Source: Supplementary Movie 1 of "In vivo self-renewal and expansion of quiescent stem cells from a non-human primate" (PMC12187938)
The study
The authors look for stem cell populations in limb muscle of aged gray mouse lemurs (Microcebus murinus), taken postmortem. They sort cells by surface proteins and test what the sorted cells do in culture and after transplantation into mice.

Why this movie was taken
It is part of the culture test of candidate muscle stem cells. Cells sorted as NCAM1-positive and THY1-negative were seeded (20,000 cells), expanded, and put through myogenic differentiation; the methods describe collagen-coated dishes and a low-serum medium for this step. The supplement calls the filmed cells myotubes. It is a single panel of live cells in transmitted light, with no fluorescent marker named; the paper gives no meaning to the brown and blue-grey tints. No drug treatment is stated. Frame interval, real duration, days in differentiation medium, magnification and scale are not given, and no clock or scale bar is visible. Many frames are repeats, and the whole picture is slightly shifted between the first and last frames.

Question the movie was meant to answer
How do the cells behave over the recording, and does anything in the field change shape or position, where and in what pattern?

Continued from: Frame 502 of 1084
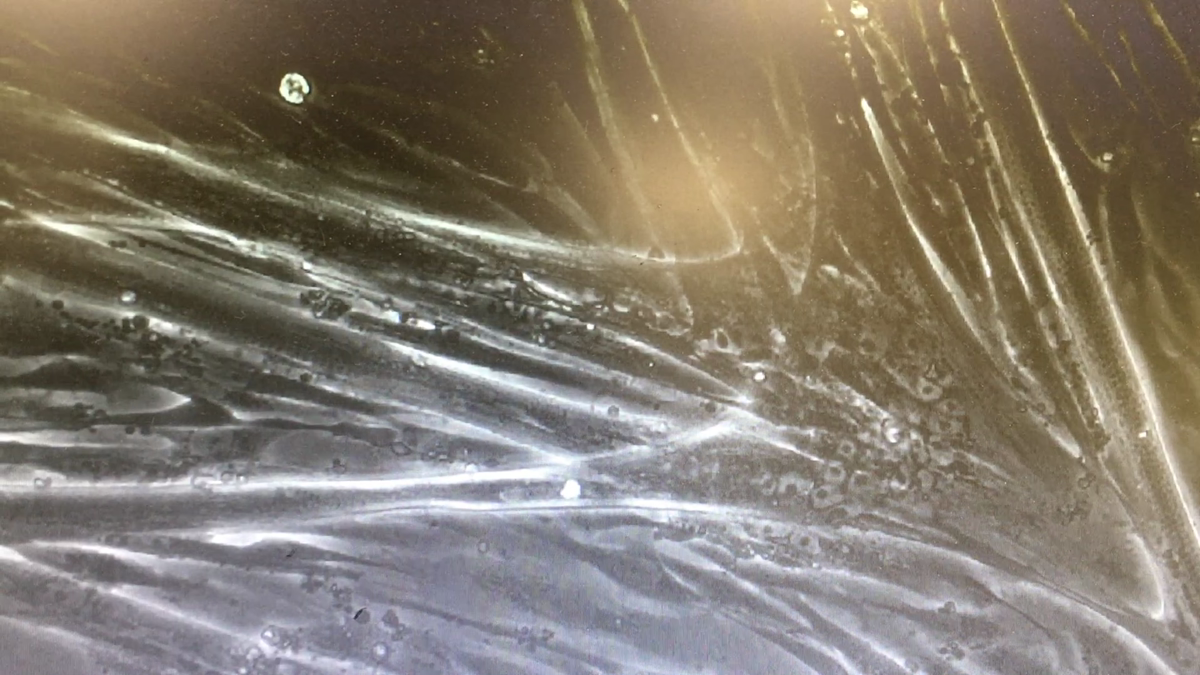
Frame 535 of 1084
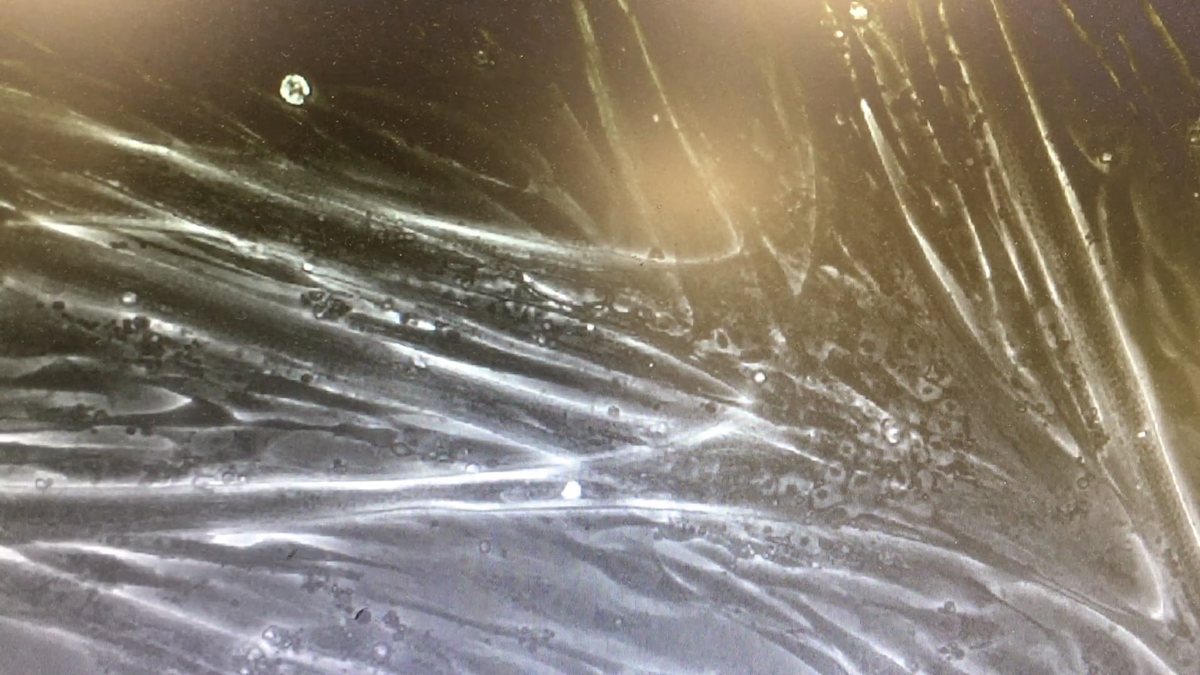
The coupled myotubes stay relaxed throughout this interval. The junction, its refractile body and the arm toward the granular region hold the same positions at every sampled point from frame 502 through 535, and the small bright bodies at the granular edge stay sharp. Counting from the end of the last twitch, the group has now been quiet since about frame 483, a pause still shorter than the one from frame 283 to 361.

A stable resting shape suggests low active force, with calcium presumably held in the sarcoplasmic reticulum and the membrane below its firing threshold. It also means that slow crawling or remodelling adds little displacement at this timescale, so the abrupt earlier shifts stand out as contractions. The pauses remain uneven by frame number, which suits irregular spontaneous firing, but repeated frames prevent real timing and a very brief twitch could be missed.

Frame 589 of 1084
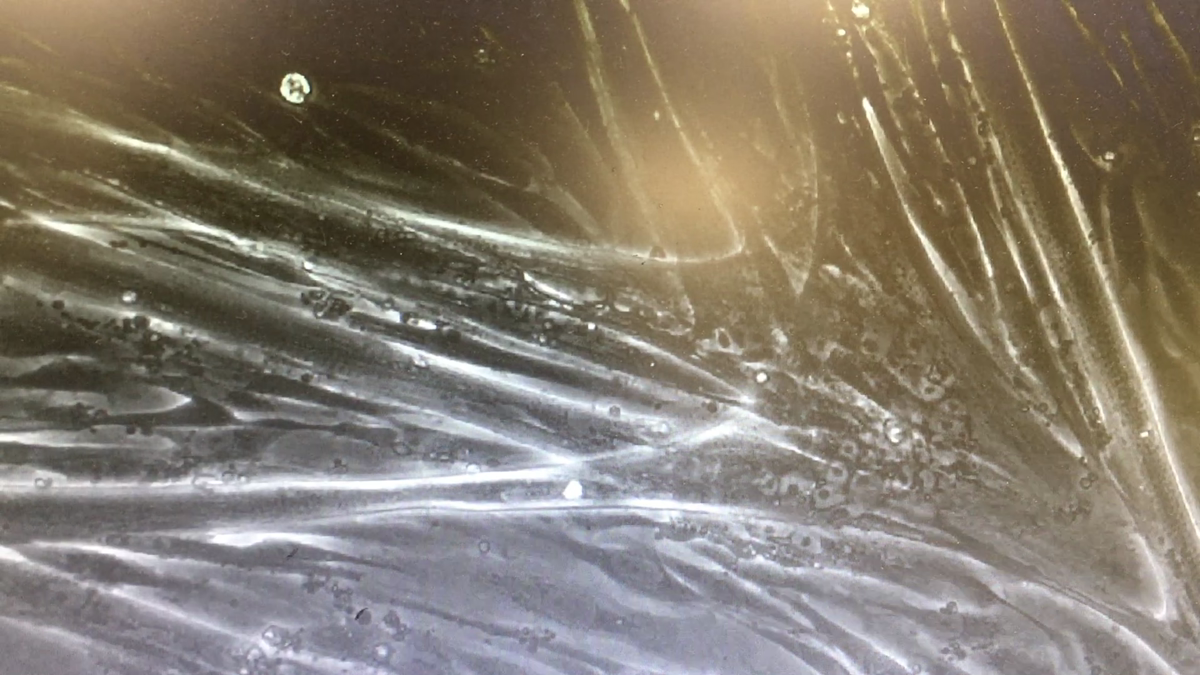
The coupled myotubes stay relaxed, and this is now their longest sampled quiet spell by frame number, running from about frame 483 to 589 and passing the earlier rest from frame 283 to 361. The junction keeps its shape, the arm toward the granular region stays straight, and the ring-like bodies keep their spacing. A very slight shift is shared by the isolated round body and the far right-hand bundle, so it is drift and not a pull.

Active force has probably stayed low because the membrane isn't reaching threshold, or isn't triggering enough calcium release. Slower spontaneous depolarisation or fatigue after the earlier pulls could lengthen the pause, but neither can be tested here, and one long rest doesn't show that activity is failing. The unchanged resting shape argues against detachment or progressive contracture. The far right-hand bundle is also quiet, so activity hasn't moved there. Brief twitches between sampled frames could be missed.

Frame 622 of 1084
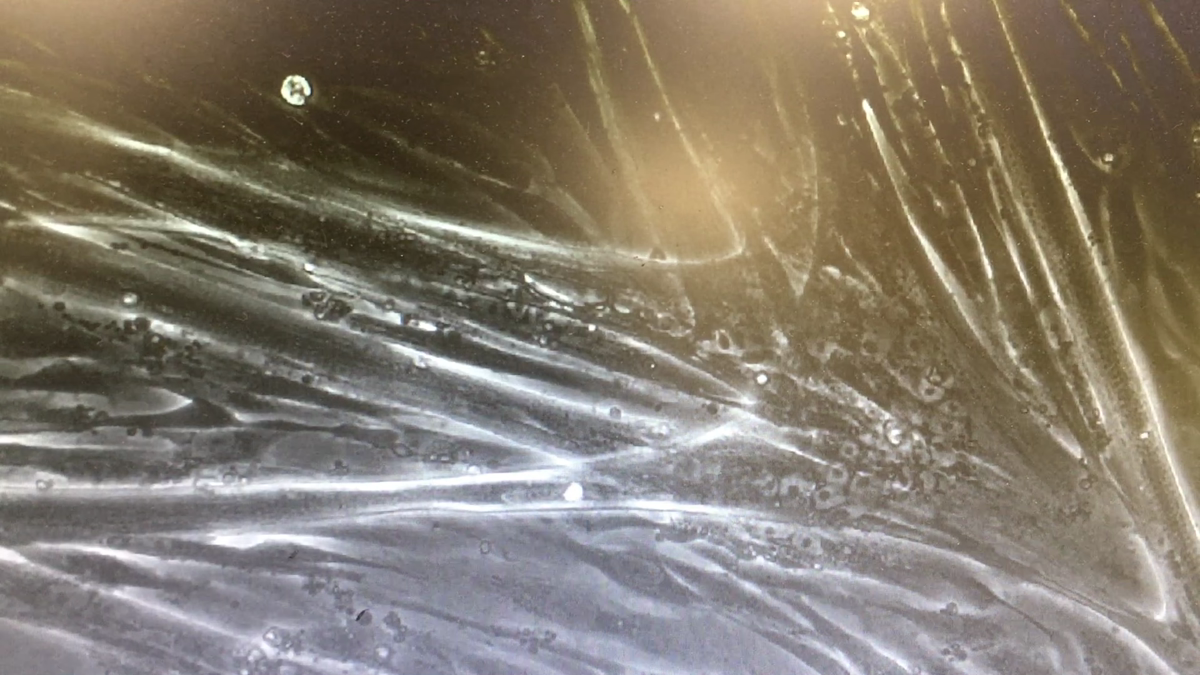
The coupled myotubes remain relaxed, extending the same quiet spell from about frame 483 to 622. The junction keeps its shape at every sampled point, the arm toward the granular region stays straight, and the tubes of the left-hand bundle hold their spacing. The junction's refractile body, the isolated round body and the far right-hand bundle all move by the same tiny amount in the same direction, so this is drift and no tube has shortened.

The tubes hold their resting length without a visible pull, so active force is probably low, with cytosolic calcium below what is needed to engage much actin and myosin. The longer pause further weakens any idea of a steady, pacemaker-like beat and suits occasional spontaneous firing. Whether excitability has fallen or the next discharge is simply late can't be told from rest alone, and a twitch between sampled frames could be missed.

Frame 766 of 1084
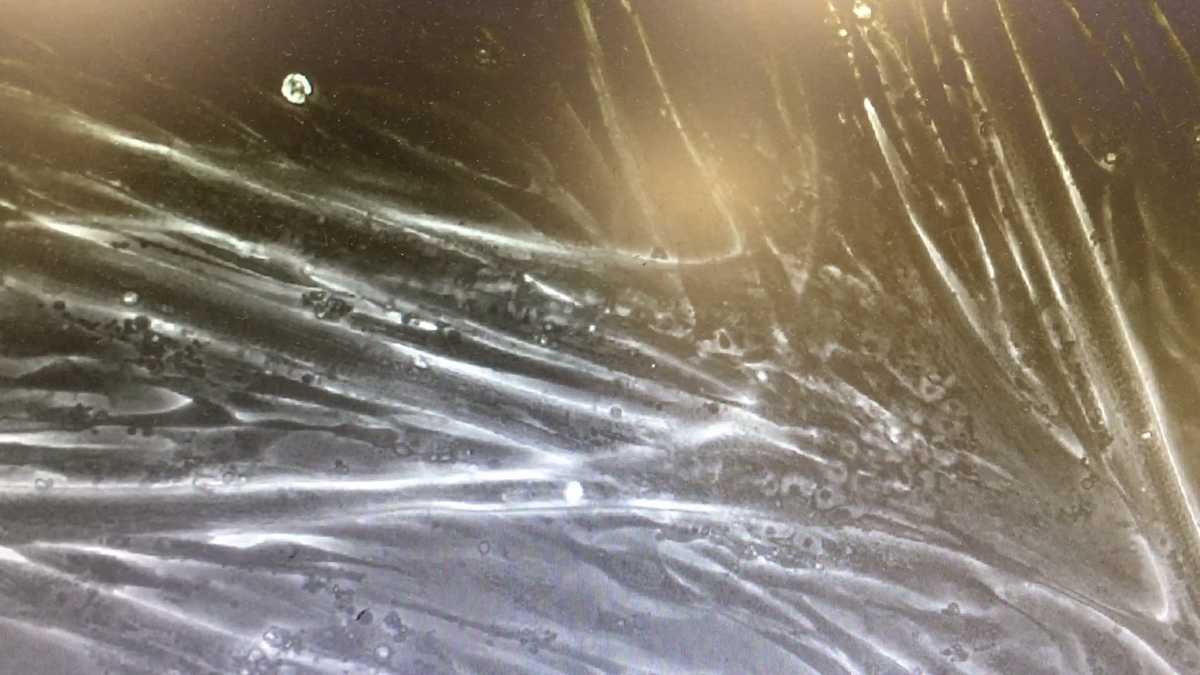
The coupled myotubes end their long rest and start another pull. They hold their relaxed shape through frame 763; only the refractile body creeps very slightly toward the granular region, a little more than the junction beside it, which suggests loosely held debris or slow settling. By frame 766 the upper tubes of the left-hand bundle lose fine detail and begin to move sideways, the arm toward the granular region blurs and bends, and the ring-like bodies smear. The junction's refractile body has already gone about a third of the way it travels in a full twitch. The isolated round body, flat cells below and far right-hand bundle stay sharp, so a general focus change can't explain it; the moving parts are probably blurred within one exposure.

Upper tubes, junction and granular region are displaced by similar fractions of a full pull, so they appear to be set off together, and nothing shows where excitation begins. A shared syncytium or electrical coupling could do this. Renewed activity argues against lasting loss of excitability or calcium stores, and the long pause again suits irregular firing. Peak and relaxation aren't yet seen.

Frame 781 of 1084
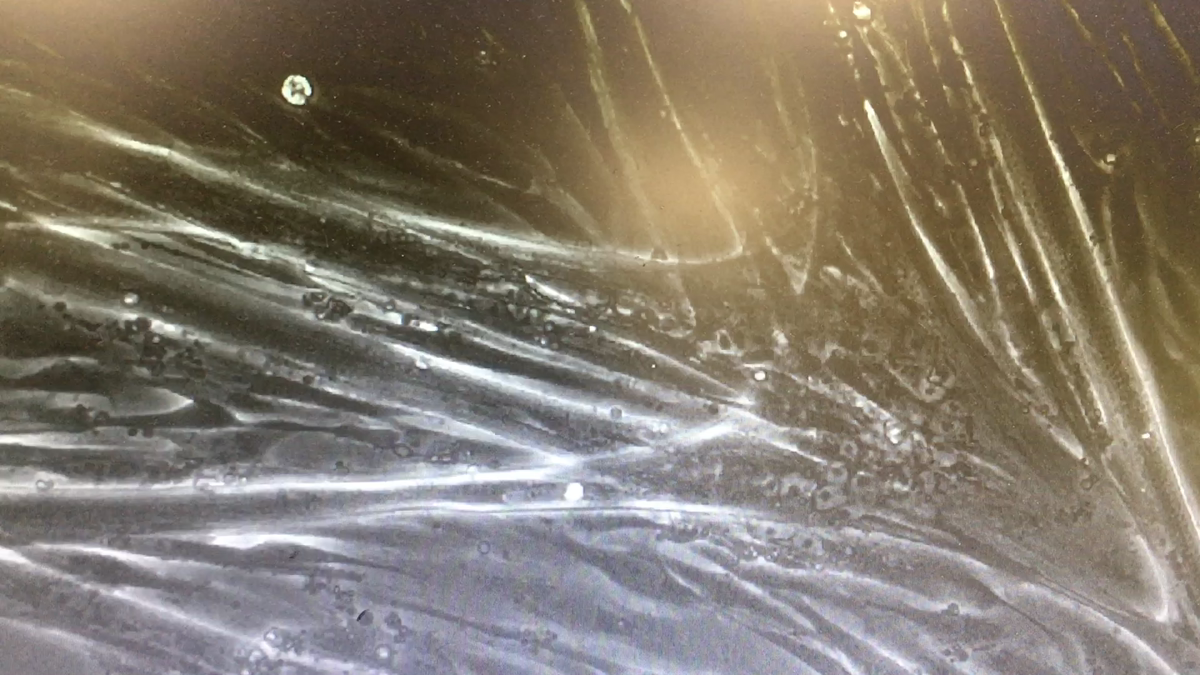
The coupled myotubes complete the pull that began around frame 765 and are about two-thirds relaxed. By frame 769 the junction and its refractile body, the upper tubes and the granular region are strongly displaced, and they are furthest drawn in around frames 771 to 773. The arm bends and a small bright body at the granular edge is pulled the same way. All then slide back, and by frame 781 the arm is nearly straight and the tubes and ring-like bodies have regained much of their detail, but the junction, upper tubes and granular region still keep roughly a third of their displacement.

This confirms frame 766 as the onset of a twitch. Its excursion is about the same as in the earlier ones, so a pause of some 280 frames has neither weakened the response nor clearly strengthened it. The short rise and fall fits one calcium release promptly cleared, and the recovered response argues against lasting fatigue or contracture. The isolated round body, the middle tubes and the far right-hand bundle hold still, so the pull stays local.

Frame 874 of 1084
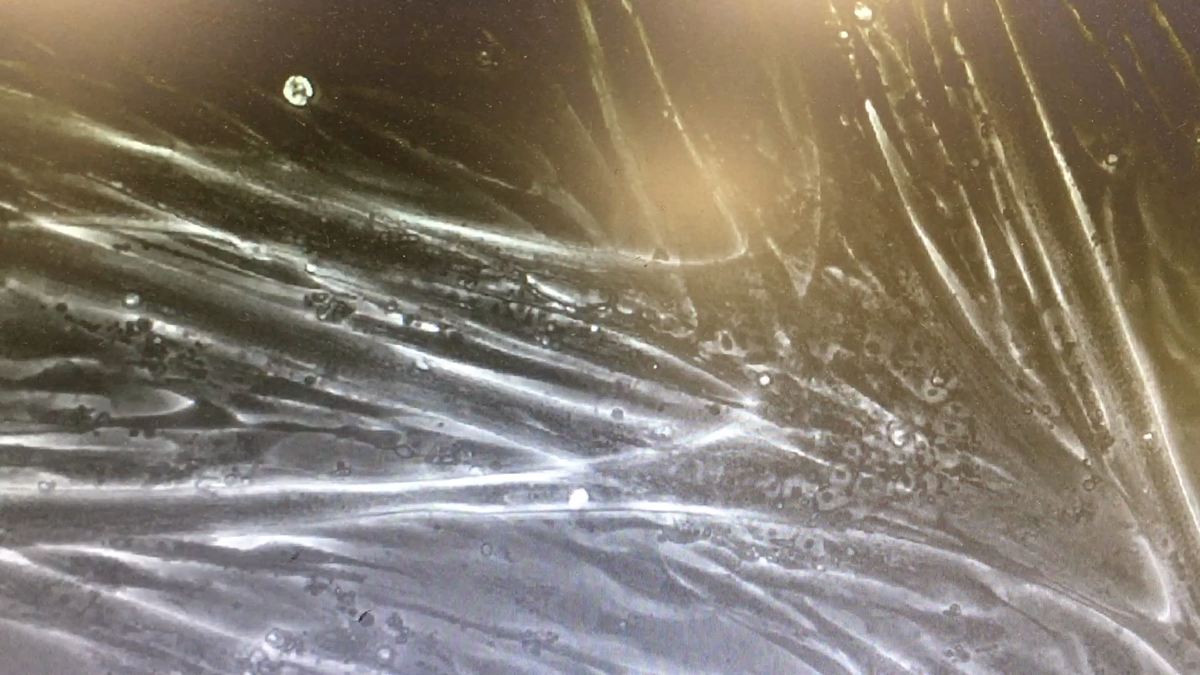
The coupled myotubes finish relaxing and then stay at rest. The last third of the displacement fades by about frame 797, and the granular region, the upper tubes and the junction return to essentially the places they held before the pull. The refractile body passes its earlier position and goes on creeping very slightly toward the granular region through frame 874, although the tubes beside it have stopped. It is probably loosely attached material slipping on the cells, so its creep doesn't show continued relaxation of the myotubes.

A fast release followed by a slower tail would suit a viscoelastic network: most force falls as calcium is cleared, then attachments and neighbouring cells settle back. A little lingering calcium could do the same, and neither is measured.

The arm stays straight and the tubes sharp, and no new pull appears. The far right-hand bundle is also quiet. This further rest again suits intermittent firing.

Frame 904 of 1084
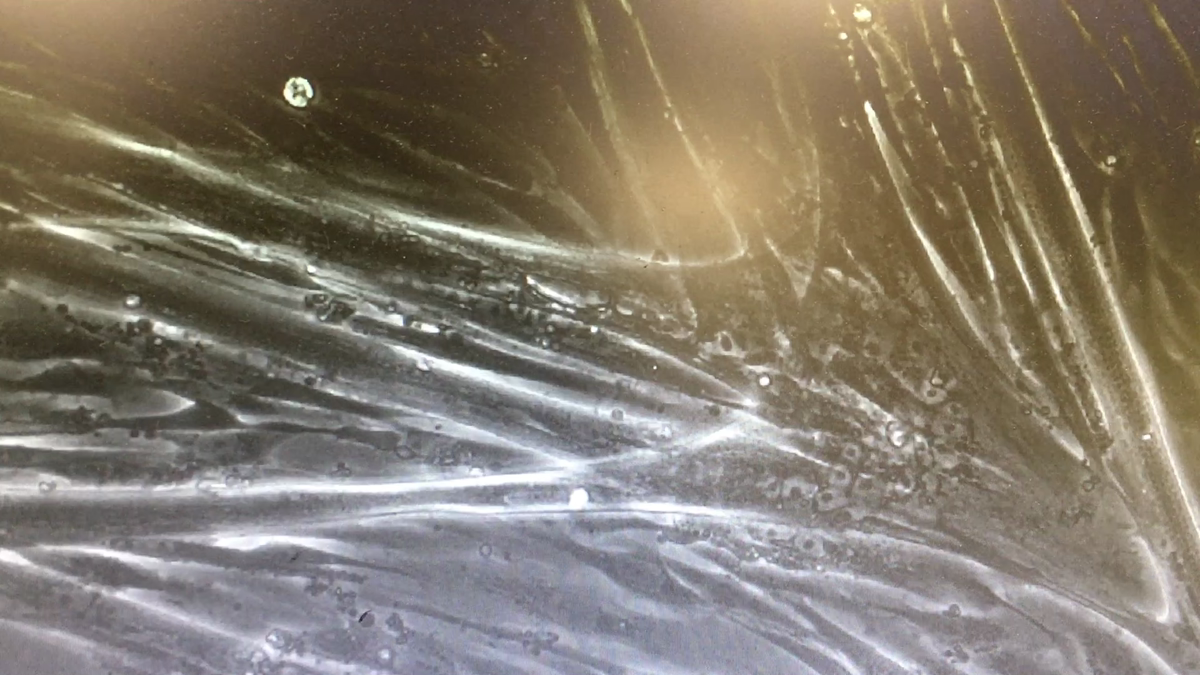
The coupled myotubes stay relaxed, and no tube visibly shortens between frames 874 and 904. The junction keeps its shape, the arm toward the granular region stays straight, and the tubes of the left-hand bundle hold their spacing, with the debris on them carried nowhere along their axis. The tiny shift by frame 904 is shared by the isolated round body, so it is drift.

The slow settling after the last twitch has therefore effectively ended, as expected if attachments and neighbouring cells have returned to mechanical balance and little cytosolic calcium remains to drive the filaments. That fits both a viscoelastic tail and slow calcium clearance, so it doesn't choose between them. The current rest, from about frame 812, is still shorter than the one from about frame 483 to 754, so it gives no reason to think excitability has failed. A brief twitch between samples could be missed.

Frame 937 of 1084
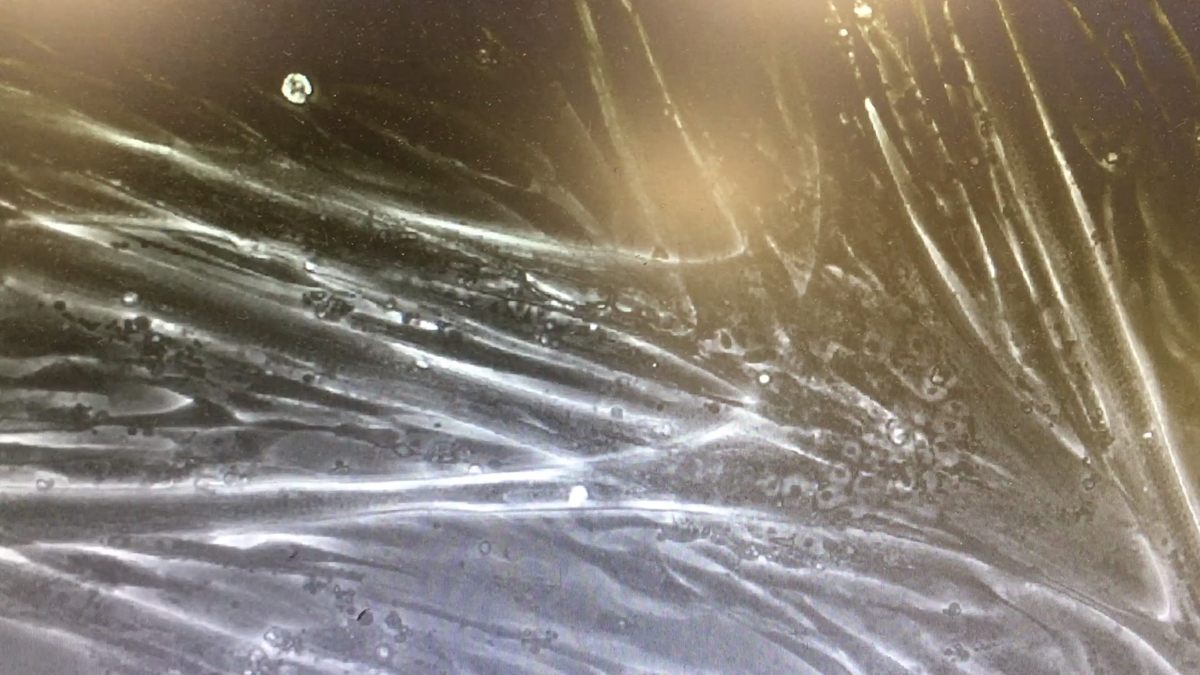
The coupled myotubes stay relaxed through frame 937. The junction keeps its shape, the arm toward the granular region stays straight, and the debris on the left-hand bundle keeps its spacing. The upper tubes, the arm and the granular region keep their sharpness at frame 937, and none shows the marked, simultaneous softening that accompanied the onsets at frames 376 and 766. The upper tubes make no sideways movement and the refractile body shifts no more than the isolated round body, so the small displacement is drift.

Active force has therefore probably remained low, with calcium held in the sarcoplasmic reticulum and the membrane below threshold or without a trigger. The rest since the last twitch is still shorter than the one before it, so it doesn't show that excitability has been lost. The far right-hand bundle shows no contraction.

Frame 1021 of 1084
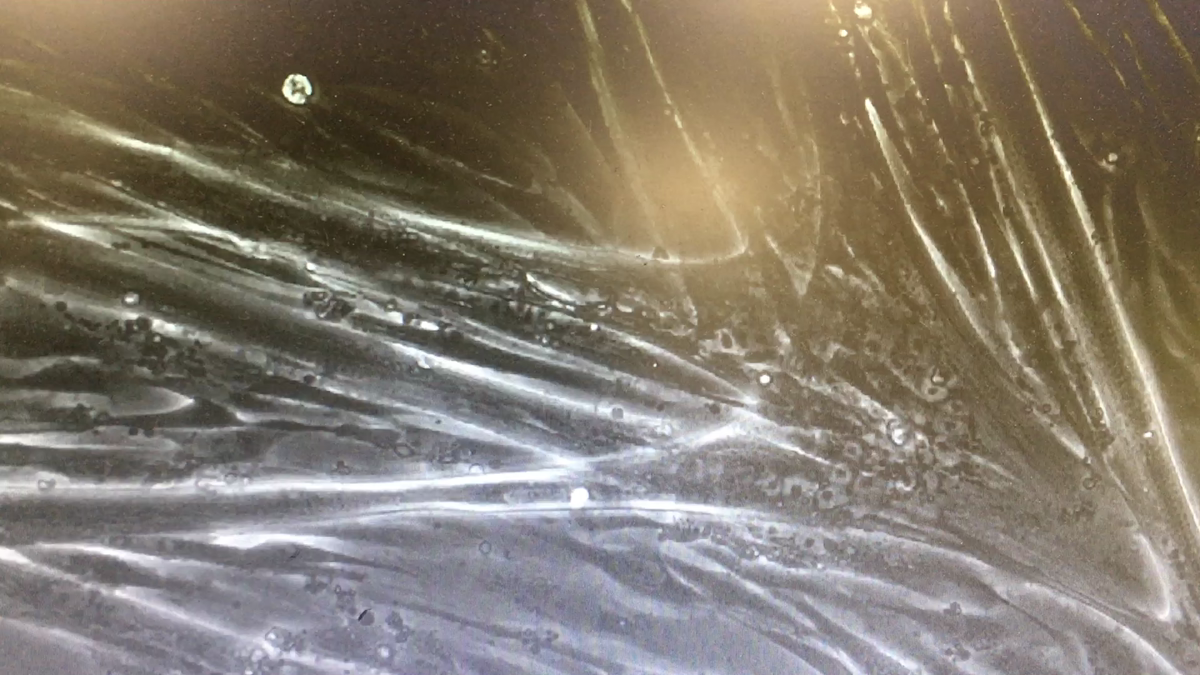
The coupled myotubes remain at rest from frame 937 through 1021. The junction keeps its shape, the arm toward the granular region stays straight, the upper tubes keep their line and the debris on the left-hand bundle keeps its spacing. The refractile body moves very slightly more than field drift, toward the granular region, continuing its slow creep while the tubes beside it hardly change; this again looks like loosely held material and not a contraction.

Every earlier pull lasted well over ten frames and displaced several parts at once, so a twitch of that kind would show here, and none does. The network keeps essentially the same resting geometry, suggesting that its attachments still hold and that little calcium-driven force is being generated. The quiet spell is lengthening toward the one that preceded the last twitch. Fewer spontaneous depolarisations, or a change in the dish during recording, could explain it, but rest alone can't separate them. The far right-hand bundle remains quiet.

